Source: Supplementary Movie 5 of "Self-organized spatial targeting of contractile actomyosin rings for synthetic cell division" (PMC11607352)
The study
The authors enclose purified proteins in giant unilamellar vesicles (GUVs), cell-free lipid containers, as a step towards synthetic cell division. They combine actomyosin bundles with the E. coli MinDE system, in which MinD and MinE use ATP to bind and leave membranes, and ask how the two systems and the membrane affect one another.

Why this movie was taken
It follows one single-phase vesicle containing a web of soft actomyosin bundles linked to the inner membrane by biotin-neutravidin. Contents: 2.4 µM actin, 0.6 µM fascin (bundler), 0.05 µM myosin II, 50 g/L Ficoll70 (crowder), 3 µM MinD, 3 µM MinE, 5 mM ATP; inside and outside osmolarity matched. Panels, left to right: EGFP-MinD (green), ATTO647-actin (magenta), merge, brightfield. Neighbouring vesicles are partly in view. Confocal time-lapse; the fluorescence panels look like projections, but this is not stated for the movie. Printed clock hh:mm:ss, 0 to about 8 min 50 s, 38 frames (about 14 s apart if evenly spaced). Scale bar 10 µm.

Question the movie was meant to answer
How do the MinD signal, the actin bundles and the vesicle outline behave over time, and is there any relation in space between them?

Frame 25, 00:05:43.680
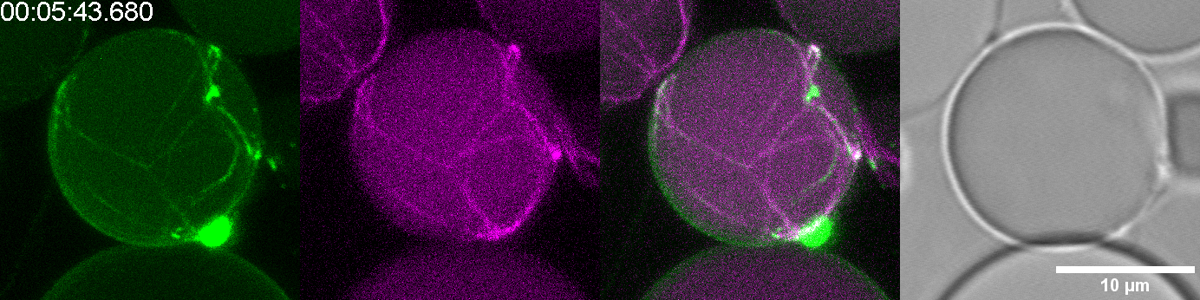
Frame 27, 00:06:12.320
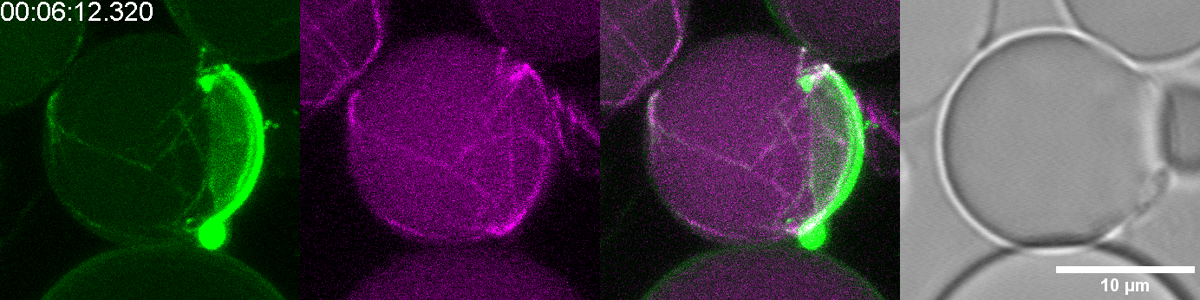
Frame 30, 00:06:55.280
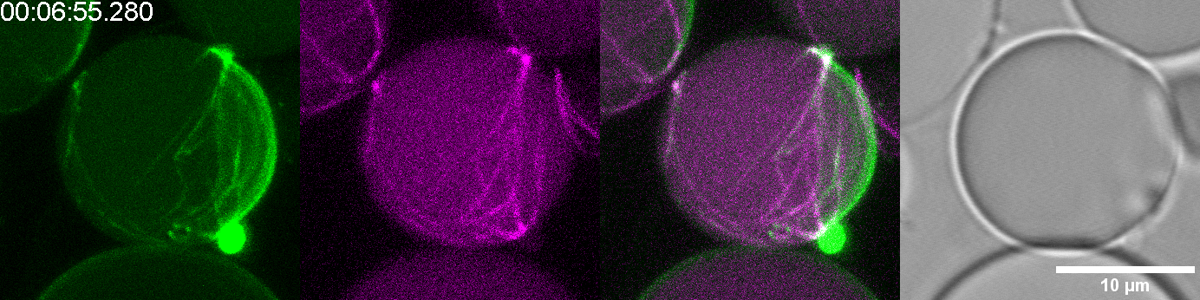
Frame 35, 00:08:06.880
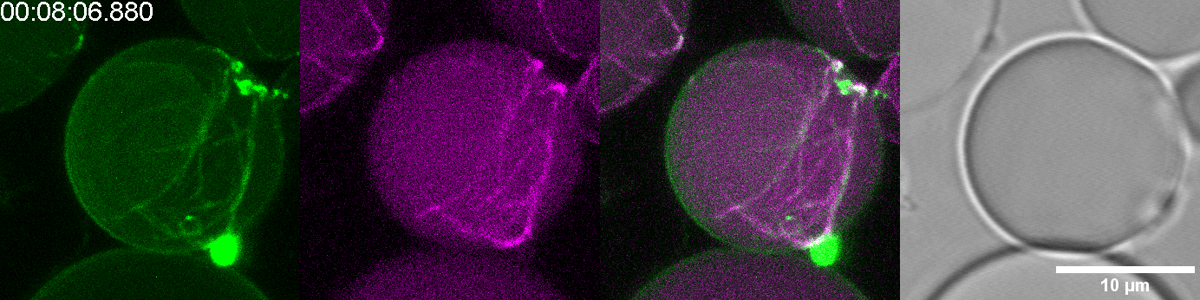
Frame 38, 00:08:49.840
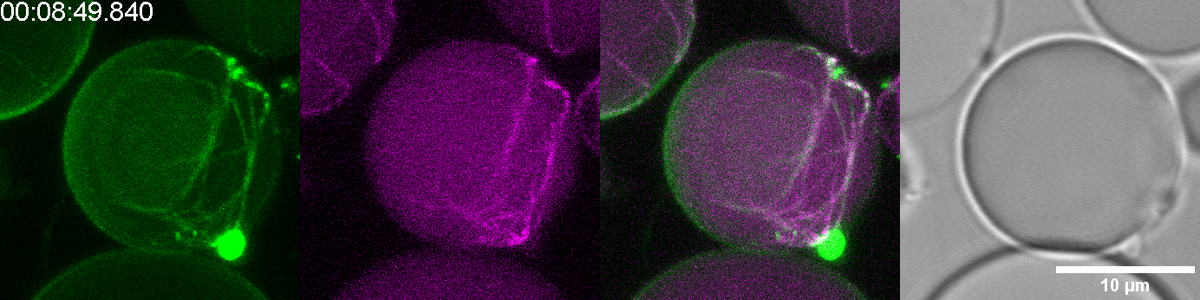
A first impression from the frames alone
A small MinD-outlined ring with bright points appears beside the bead and persists. Seen in the close-ups: a small loop appears around 5:29, is clear at 6:26 (roughly 1.5 µm across), breaks into several bright points at 6:40 to 6:55, looks like a ring again at 7:38 to 8:06, and is still traceable at the end. The notes never mention it. It does not follow the MinD cycle of the nearby membrane. Inference: it could be a second bleb or bleb neck seen end-on, an internal vesicle, or a curled actin loop carrying MinD. A ring of MinD spots at an actin junction would be unusual.

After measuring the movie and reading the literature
Old flat MinD ring turns into view
A small spotted MinD ring that seems to form beside one vesicle's bud is most likely a structure that was there from the first frame, seen edge-on at first and more open later; what it is made of is untested.

What the ring is made of could not be tested: there is no membrane dye, single slices are not in the file, and slices were about 2 µm apart. The report concerns one ring in one vesicle.

The first reader saw a small MinD-outlined ring appear beside the bright bud at about 5:29 and persist. The ring is real: a loop with one to four bright points is visible in 15 of 15 frames from 24 to 38, with a fitted long axis of about 1.3-1.7 µm. It shows no sign of following the MinD cycle. As the lower-left membrane varied between 49 and 174 display units, ring contrast stayed at 60-77 (r = -0.09, 11 frames).

Its apparent birth is probably misleading. In 20 of 20 frames from 1 to 20, a bright streak or narrow loop lies on the lower edge of the same vesicle. In frames 1-8 it is 1.73-1.89 µm long and 0.49-0.59 µm thick. A MinD wave hides it for three frames, and an open ring is in view as the wave fades while the actin web shifts. Fitted axis ratio was 0.13-0.30 in 5 of 5 early frames and 0.60-0.97 in 9 of 9 usable late frames. The simplest account is one thin object turning. Identity across the gap is inferred, at about 80 per cent. The bright points were also there from the start.

Some measurements speak against the simple picture. In 9 of 9 late fits the ring is rounder than a disc lying in a sphere's surface should be, so it may be lifted off the wall or have changed shape. Its contrast is about half the early value, which edge-on viewing could explain. Actin on the ring was slightly above shifted copies in 10 of 11 late frames, though with mixed correlation. A soft flattened vesicle and a curled bundle therefore remain open. A bud neck is less likely, since no bud was seen in profile.

A somewhat larger spotted loop lasts beside the actin-filled bud of Movie 3, 1 of 4 movies opened. Stable green clumps occur in Movies 1 and 7, and the authors mention lipid or protein aggregates. I favour an inert deposit bearing MinD, at about 40 per cent. Fig. 3a shows the object unlabelled; Supplementary Fig. 5c follows only the bud. The nearest other paper opened, PMC7986748, has flat vesicles and aggregates but no such ring.

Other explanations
1. Soft small vesicle flattened between the two large vesicles, rounding as it leaves the contact (about 0.22). For: flat phase is at the contact; late loop rounder than tilt predicts in 9 of 9 fits. Against: late ratio still varies 0.60-0.97 and there is no brightfield outline. A rigid sphere is excluded only if it is the same object.
2. Curled actin bundle carrying MinD (about 0.18). For: MinD lies along other bundles; actin slightly above shifted copies in 10 of 11 late frames. Against: none clearly beyond 2 SD, correlation sign mixed 6 to 5, possible edge bias.
3. Mouth or neck of a second small bud (about 0.13). For: Movie 3 loop beside a bud neck. Against: no outward bud seen in profile in frames 1-20.
4. Crossing bundles in projection (under 0.03). Against: closed loop moving as one over 15 frames.
5. Rim of the contact with the lower neighbour (under 0.03). Against: at frame 28 it is centred near y = 215, with the lower edge near y = 250.
6. New assembly at 5:29 (about 0.15-0.2 that the late ring is a different object). For: hidden frames 21-23. Against: streak in 20 of 20 earlier frames, and no separate streak evident there afterwards.
Rival 6 concerns identity and overlaps with the composition rivals.

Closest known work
Nearest opened: PMC11607352 (source; passages, Fig. 3, Supplementary Figs 3 and 5): same vesicle and out-bud; loop undescribed.
PMC7986748 (passages opened): MinDE on flat vesicles with bulging rims, membrane-protein aggregates and buds. Same: flat membrane structures and aggregates in a Min assay. Differs: supported bilayers, structures moving with the Min cycle, no spotted ring in a vesicle.
PMC6823393 (passages opened): Min proteins deform liposomes; its ring-like structures are FtsA-FtsZ.
PMC8050101 (opened by search words only, no match): actomyosin rings in vesicles, no Min proteins.
Others seen only as abstracts.
Left as new: only the description of one persistent spotted loop that ignores a Min wave; its nature is unknown.

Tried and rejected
First automatic circle fit locked on to other structures in several frames; replaced by extents along and across the rim and ellipse fits from hand-checked centres. Extents at frames 24-27 include bud glare and are not used; several late extents include neighbouring bundles. The ellipse fit at frames 31-32 misses a point; the early short axis reached its allowed minimum at frames 5 and 8, so only 'thin' is claimed. Brightfield circle fits at and after frame 34 failed, so late tilt predictions are approximate. An earlier wording that there was 'no consistent actin excess' was too strong: 10 of 11 late frames are slightly high. The Movie 1 loop was not counted.

